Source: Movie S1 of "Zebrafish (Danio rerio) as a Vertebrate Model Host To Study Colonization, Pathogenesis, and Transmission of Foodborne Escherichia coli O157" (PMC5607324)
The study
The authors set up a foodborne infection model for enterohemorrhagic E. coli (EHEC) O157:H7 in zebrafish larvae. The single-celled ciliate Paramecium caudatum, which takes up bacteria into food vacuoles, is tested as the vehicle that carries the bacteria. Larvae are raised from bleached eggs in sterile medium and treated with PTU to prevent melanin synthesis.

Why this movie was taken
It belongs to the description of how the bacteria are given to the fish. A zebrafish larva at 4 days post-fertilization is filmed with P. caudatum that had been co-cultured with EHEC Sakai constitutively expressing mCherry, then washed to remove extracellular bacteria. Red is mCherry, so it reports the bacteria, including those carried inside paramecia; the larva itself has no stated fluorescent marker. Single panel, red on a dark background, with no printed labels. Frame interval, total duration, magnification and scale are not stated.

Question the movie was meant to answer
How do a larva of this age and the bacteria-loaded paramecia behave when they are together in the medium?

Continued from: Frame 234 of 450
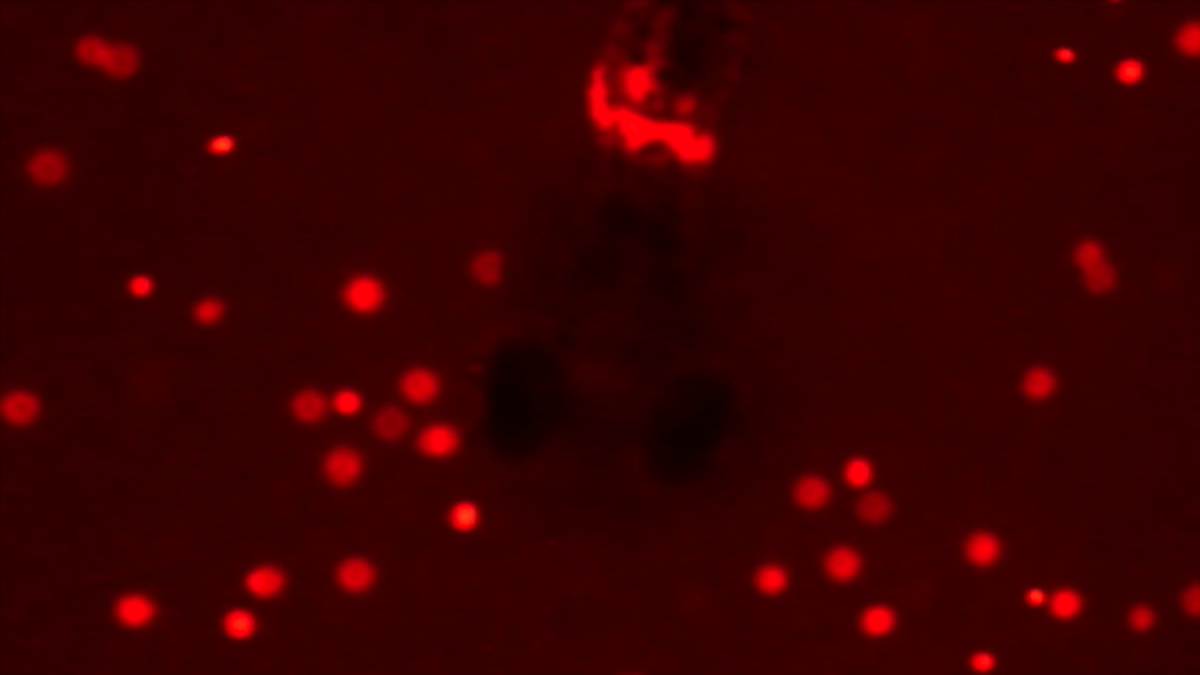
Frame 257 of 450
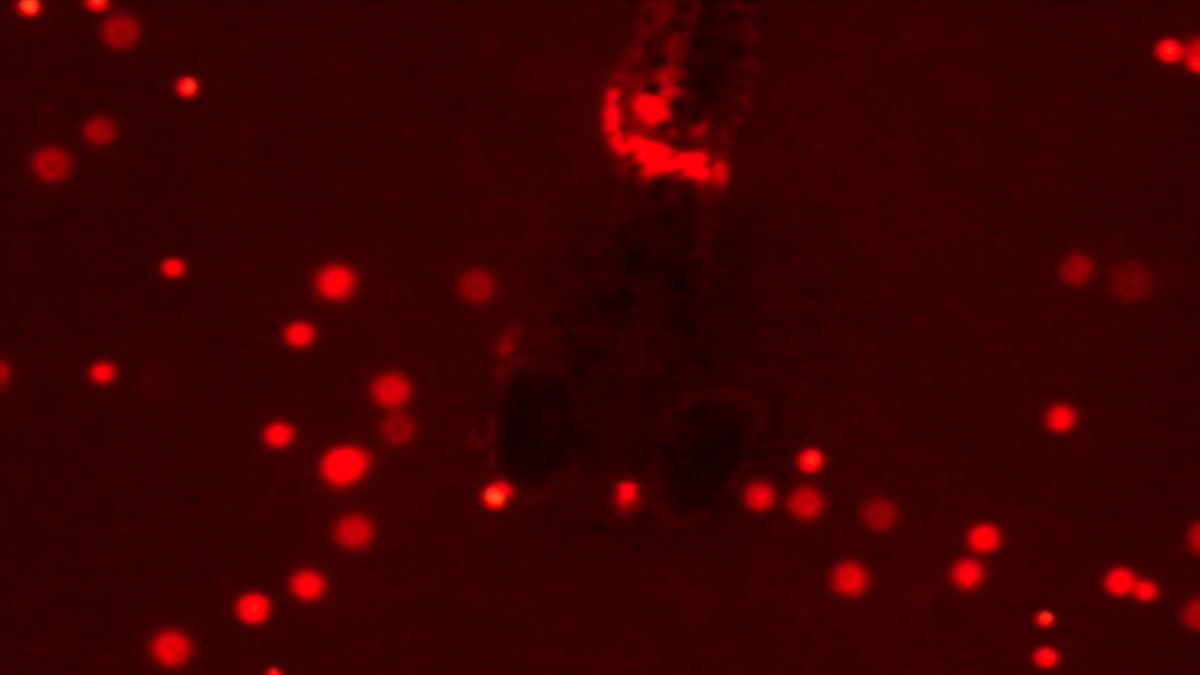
The larva creeps forward by about a quarter of an eye-length without a burst, undoing its last backward step, while its outline sharpens and lightens again as if it were settling. Its eyes and trunk cluster advance together while many nearby carriers hardly move or head other ways, so a shared current explains this poorly; recoil from the last stroke and gentle fin sculling are more likely, though no fin is visible.

A faint mCherry parcel between the eyes travels along the midline and brightens as it reaches the snout edge. This is the reverse of ingestion: a carrier probably passed under the head, although ejection from the mouth cannot be excluded. Another carrier meets the front rim of one eye and a third moves in beside the other eye, yet neither draws a strike. The eyes do not turn inward either: the angle between their long axes falls from about 30 to 20 degrees, whereas in other work hunting begins with an inward turn of about 19 degrees [PMC4386024].

In the group beside the first eye, one carrier slides across a dim neighbour, which reappears intact, and then overlaps another, as expected at different depths.

The trunk band keeps its curve as finer dark gaps emerge, so focus or body roll explains its recent change better than shifting gut contents.

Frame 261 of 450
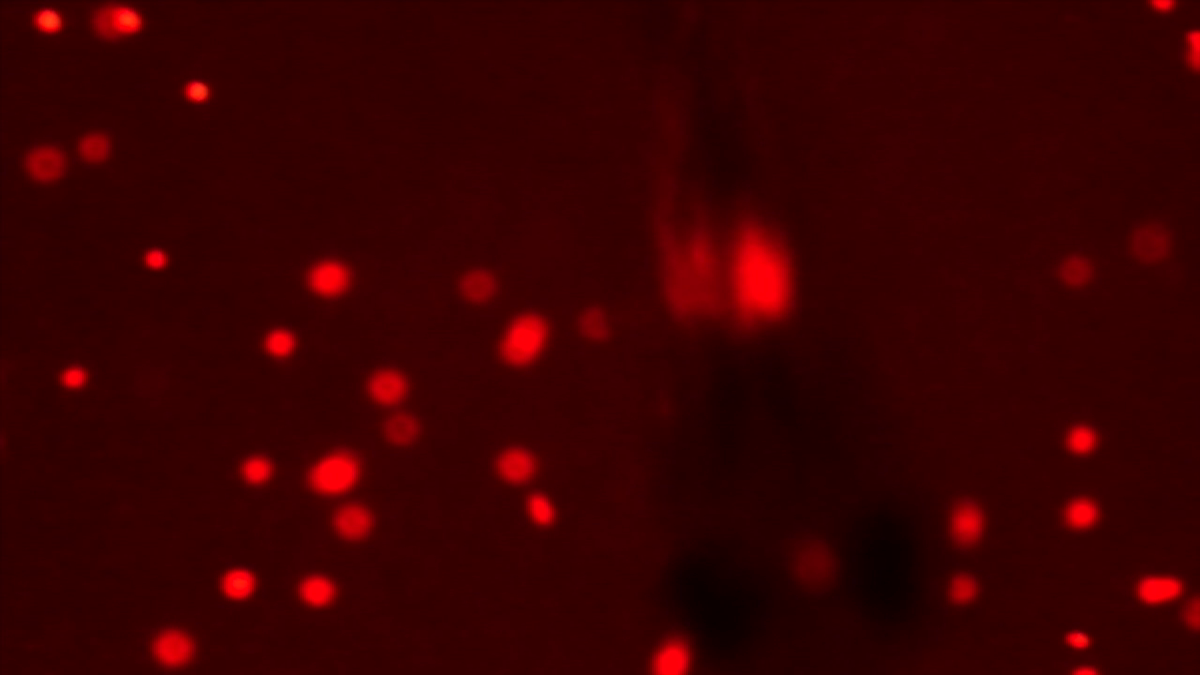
The larva ends its slow creep with a turning bout: the head swings sideways by nearly the spacing between its eyes while the trunk shifts far less, then the whole body thrusts forward by about one and a half eye-lengths. Body muscle probably bends it first and then drives it ahead, streaking the trunk mCherry along the axis. The head turns toward the carriers beside one eye, so orienting to prey is possible, but so is routine turning. The movie apparently repeats an image between the two phases, so their timing is uncertain.

As the head leaves, it uncovers a bright carrier, a dim neighbour and a pair near the old eye position, confirming that the body had screened them. The two carriers that lay at the eye rim and the snout edge probably merge in one zigzag smear, as if jostled by flow; two compact carriers then appear, one ahead of an eye and one left behind the head, so both are probably accounted for. On the new path, broad carriers vanish beneath the head; one shows faintly between the eyes and shifts forward less than the head does, so the head is probably passing over it. No capture is evident.

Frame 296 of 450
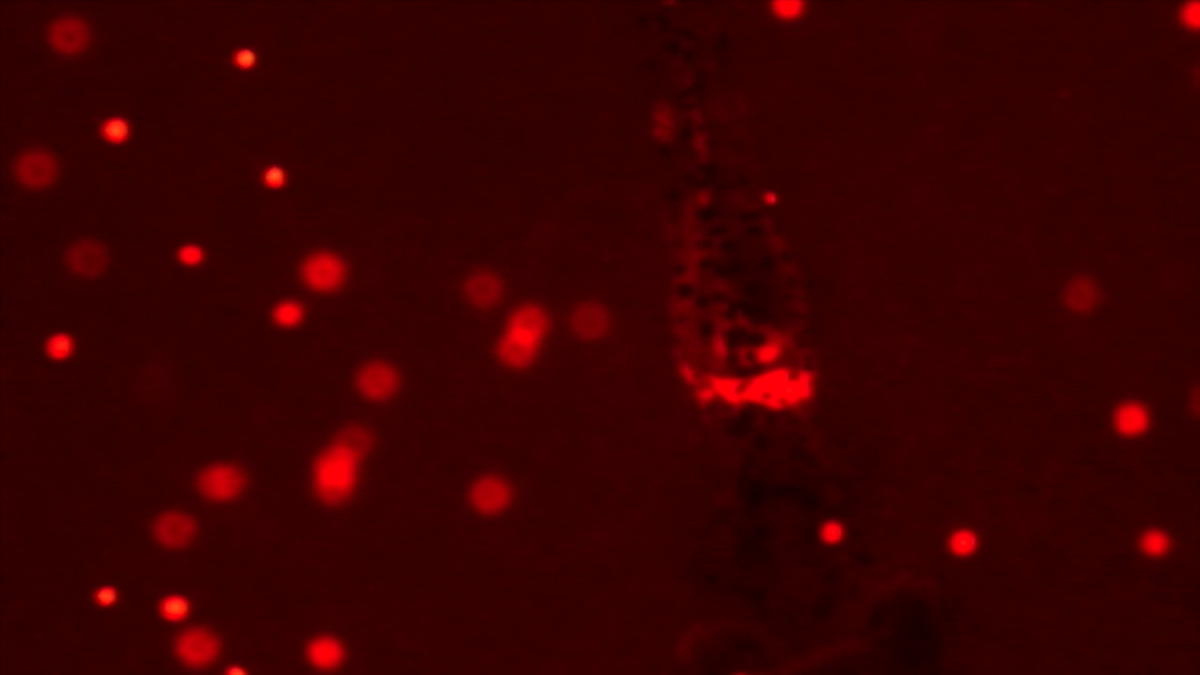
The larva stops driving itself forward and coasts to near rest: trunk displacement is large at first, falls sharply, then becomes a slow creep, as expected when water drag absorbs a bout's momentum. Its snout is now beyond view, so capture there can no longer be judged.

A compact carrier becomes bright over the back of the head and moves trunkward as the larva inches the other way. It stays off the midline and as bright as its free neighbour, so it probably swims on the viewing side; passage down the throat is less likely but cannot be excluded. Beside the body, one small carrier heads out of view and a dim one slides into overlap with a bright neighbour.

The trunk signal sharpens, partly through focus, into a ragged band across most of the body's width and then holds its form, without visible gut contraction. My gut assignment leaned too heavily on its moving with the body: autofluorescent yolk, pigment cells or bacteria on the skin could do the same.

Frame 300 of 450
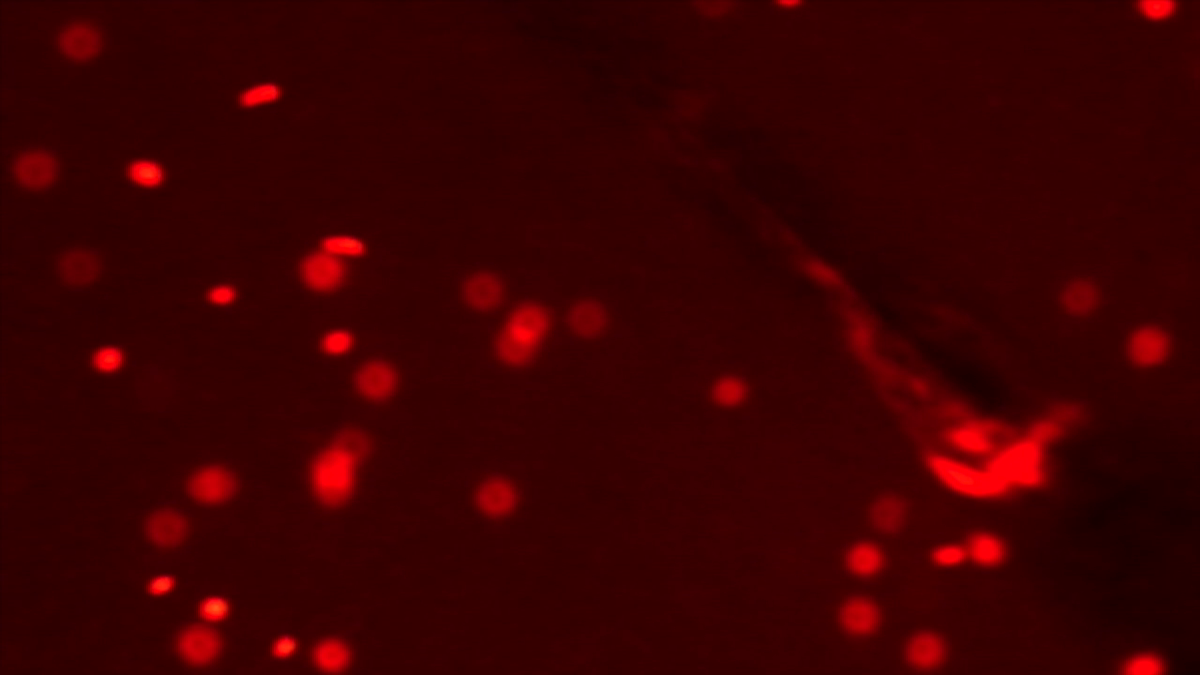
The larva turns abruptly and swims off, its trunk swinging through roughly 45 degrees before driving forward along the new heading. One-sided trunk contraction followed by propulsive beating is the probable cause. The trunk signal first blurs into long streaks, then sharpens further along as the thrust weakens; a repeated image between these phases leaves their speed uncertain. Whether this is escape or routine turning is unclear.

Small carriers well to the side swirl into hooks, then shift roughly along the larva's new course, as if drawn after it. Their shared direction indicates flow rather than ciliary swimming. Broad carriers among them hold still, supporting a different depth, perhaps near the floor.

The departing head and trunk uncover intact mCherry parcels, again showing screening rather than ingestion. The mouth is out of view, so capture cannot be judged.

The trunk band keeps its rounded mass and now joins a tapering streak toward the tail. That would suit gut contents, but also autofluorescent yolk extension, seen from a slightly rolled body.

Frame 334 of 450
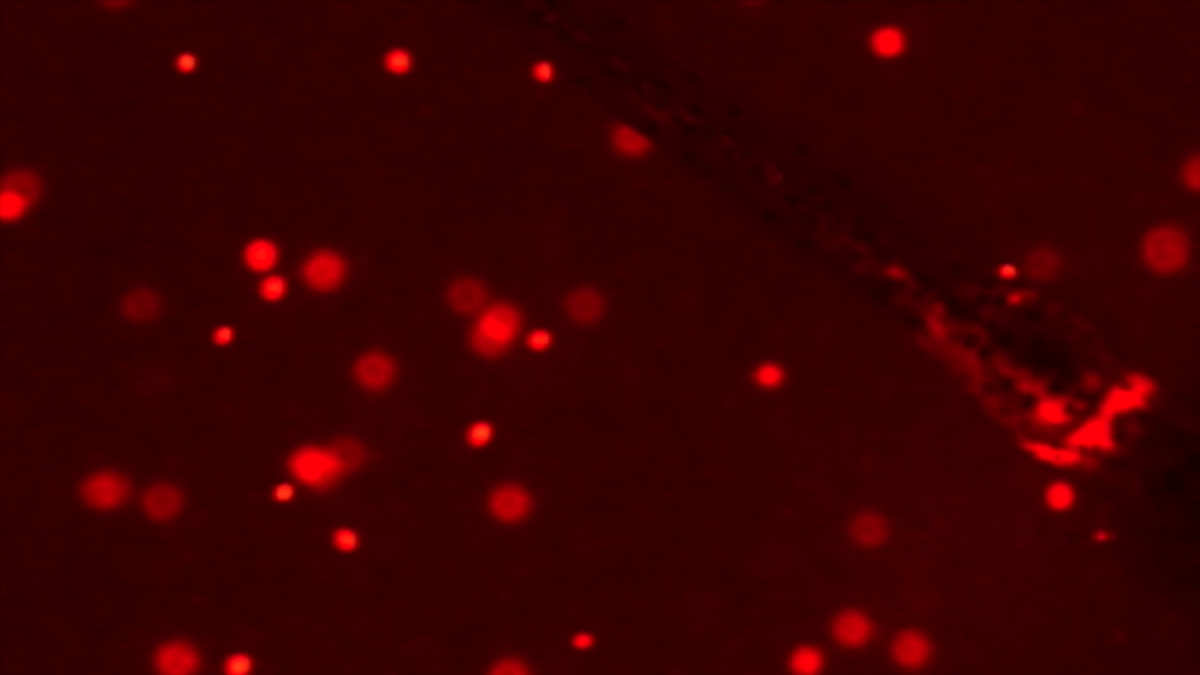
The larva rests after its turn, creeping forward and sideways by about half an eye-length, then jerks toward its tail by about a third of an eye-length, partly returns, and probably rolls slightly. The jerk resembles the brief recoils seen earlier. The body-bound signal keeps one form during the creep, with a lattice of dark round gaps, then becomes a narrower, broken band after the jerk. The tapering streak dims at the same time, so a changed view explains this better than lost bacteria or gut contraction. The gaps hold their places within the pattern, so they are probably fixed to tissue, perhaps pigment cells shading signal beneath. That makes my gut-contents reading weaker still; autofluorescent yolk or surface tissue would fit at least as well.

With swimming flow gone, the small carriers resume separate, wandering courses. Two meet beside the flank and the larger touches the trunk signal, but it lies intact and clear of it once the body shifts: overlap, not uptake. The smaller dims at the head's edge, while another brightens as the tail uncovers it, both consistent with screening. The mouth stays out of view, so feeding cannot be judged.

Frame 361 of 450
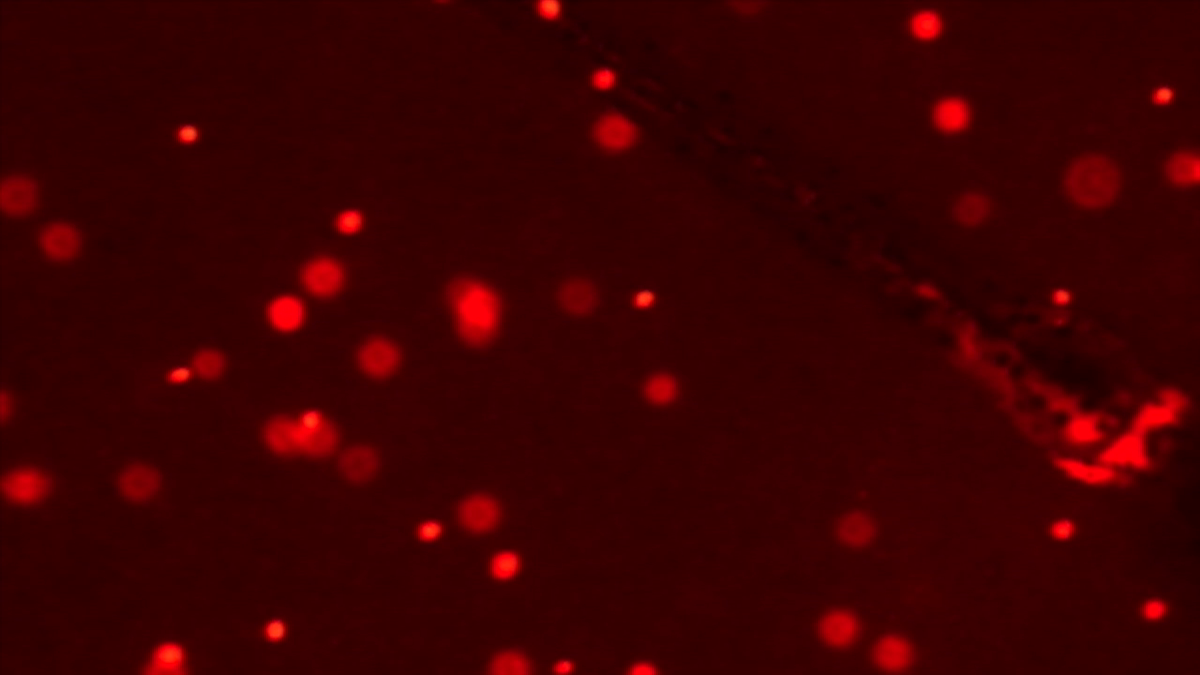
The larva interrupts its rest with a brief back-and-forth movement. It holds nearly still, jerks tailward, then shifts headward past its starting point and settles slightly ahead. Pectoral-fin sculling or weak body bending could do this, but neither is visible. Small carriers beside both flanks follow each reversal while broad ones farther away stay on course, so local water movement carries them. One had just touched the trunk signal; it travels back with the body, then comes clear intact, again overlap or contact rather than uptake.

The carrier that dimmed at the head's edge brightens, fades again under the shifted head, then re-emerges compact beyond it, directly supporting screening. The trunk pattern blurs during the jerk and recovers nearly the same patches and gaps, as expected of signal fixed to tissue, with no visible gut contraction.

Away from the fish, small carriers thread between and across broad neighbours and separate unchanged, consistent with ciliary swimming at different depths. The mouth remains out of view.

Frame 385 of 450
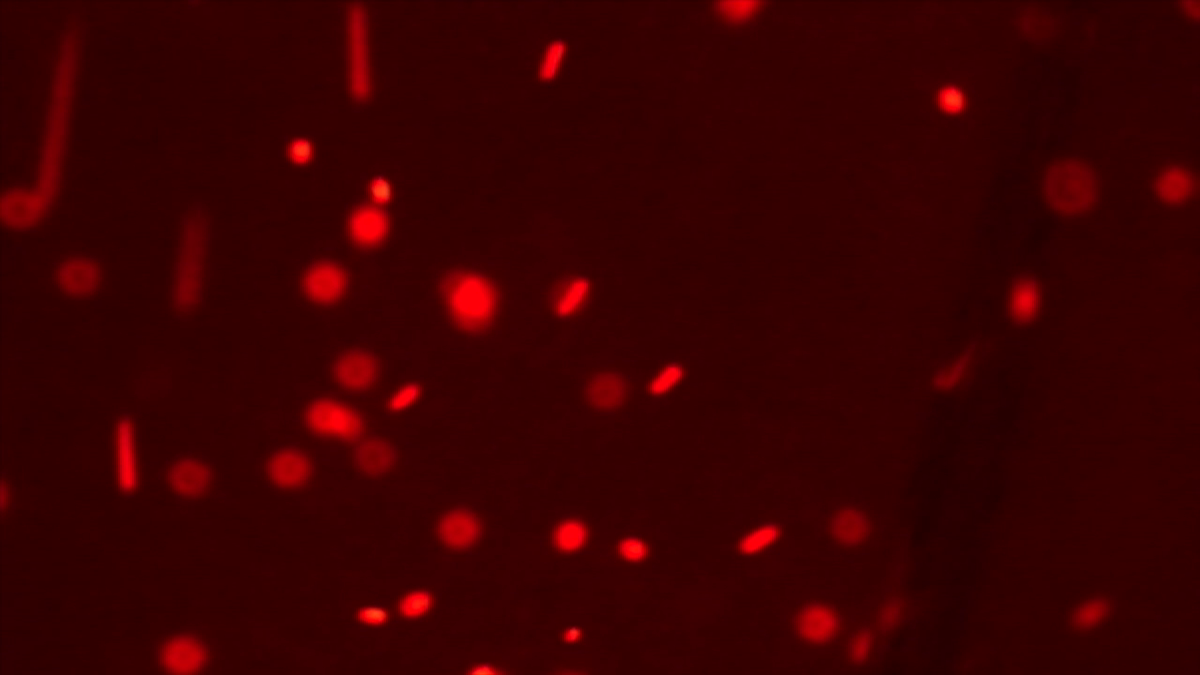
The larva ends another rest with an abrupt swim that carries its head and trunk signal out of view. Until then it makes one small recoil toward its tail, like the earlier ones, and creeps headward at the end. In the burst its outline is lost to blur, and only a dark band, probably its tail or rear trunk, then lies across the field at a steeper angle. One-sided muscle contraction probably reoriented the body, but the bend itself is too blurred to follow and no trigger is visible.

Small carriers over most of the field, far from the departing fish as well as near it, first draw long, curved trails; these then shorten into straighter streaks, nearly parallel far away and shorter and oblique closer in. The tail probably set this water moving as it swept past; synchronous streaking argues against ciliary swimming, and the shortening shows the flow dying away. Broad carriers between them stay round and in place, again suggesting slower water at another depth.

Before the burst, a small carrier vanished at the head's edge, and a faint parcel then brightened nearby. Screening is likely, though they may be different carriers. The mouth remains out of view, so feeding cannot be judged.

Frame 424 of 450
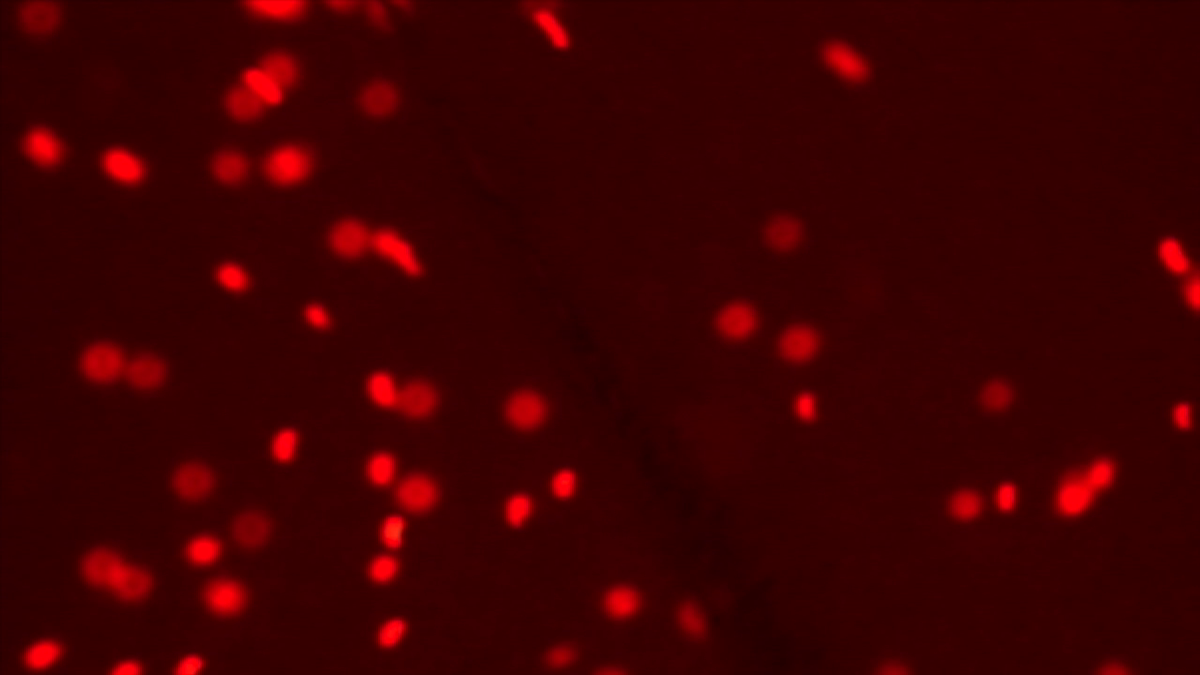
The larva rests, then turns again. Its dark rear trunk or tail first drifts slowly sideways and nearly stops, while becoming narrower and more sharply textured, probably through slight body roll or refocusing. The parallel streaks shorten into compact mCherry parcels, so the burst's flow dies away. Small carriers then gather among broad neighbours in temporary rows and pairs that loosen again, as expected of slow swimming at different depths; one travels along the tail's edge intact.

The tail then blurs and swings through about 40 degrees to an oblique course leaning the other way, probably through one-sided muscle contraction. Small carriers near it draw long curved trails as the swing begins, so the body sheds flow. At the same moment the broad carriers jump together by about one and a half eye-lengths, and then keep shifting the same way on both flanks with their spacing kept. That fits the view or dish being moved better than tail-driven flow, so displacement alone overstates swimming here; someone may be following the fish. The tail still changes angle relative to these carriers, which confirms a real turn. Some small carriers later streak obliquely, suggesting local flow or moving water as well. With the head out of view, capture cannot be judged.

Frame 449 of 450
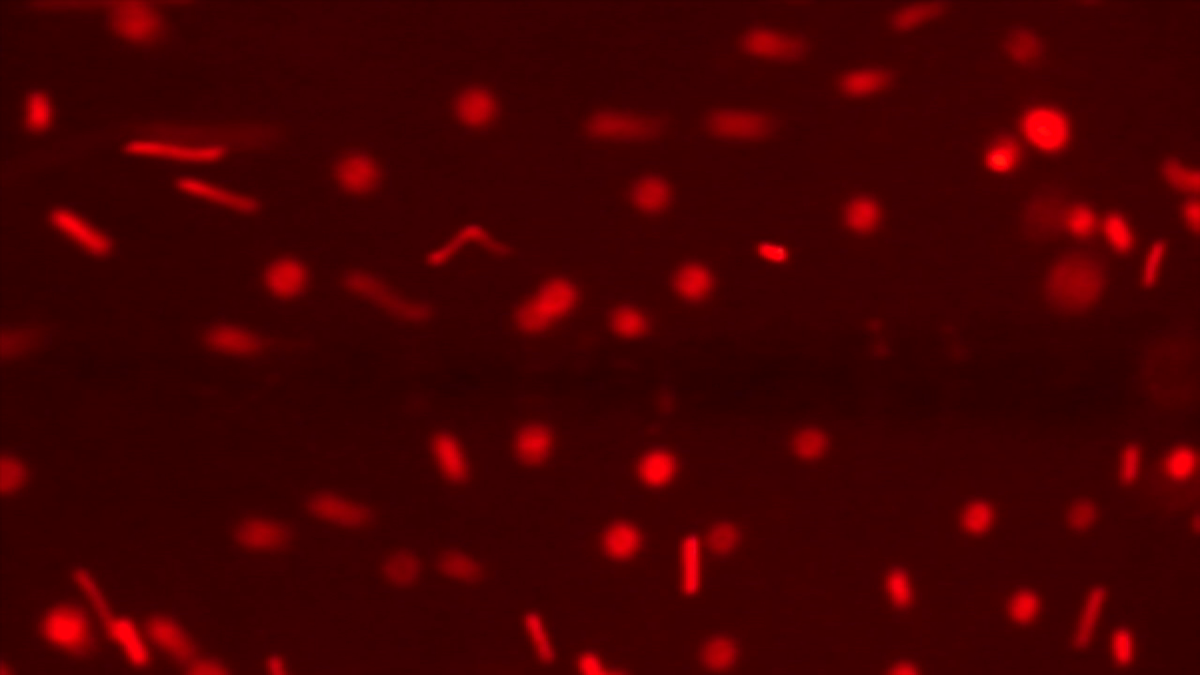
The larva probably makes little headway of its own until a final sharp turn. First the small carriers streak together on both flanks, in a direction that keeps changing, while broad carriers shift more steadily and keep their spacing. The trunk meanwhile slides along an almost unchanged axis, bringing its mottled signal into view. Moving the dish or view explains this better than tail beating, and liquid sloshing in a moved dish could make the small carriers travel differently; the oblique streaks I attributed to local flow may have had the same cause.

The larva then turns abruptly. The trunk signal smears into a broad curved streak beside a dark patch, probably the head, as expected of a fast-turning, bent body, and small carriers across the field trace long hooks and curves. In the next image the trunk signal has gone and the tail or rear trunk lies straight, roughly 60 degrees from its former course, with shorter lines and hooks around it while many broad carriers stay round. One-sided muscle contraction is the probable cause, and the flow is already fading.

Before this turn the mottled signal reappeared with similar dark gaps, again suggesting tissue-fixed shading. The mouth stays out of view. Across the movie, fish and loaded prey meet repeatedly, but no capture is clearly visible, so bacterial uptake remains unproven here.

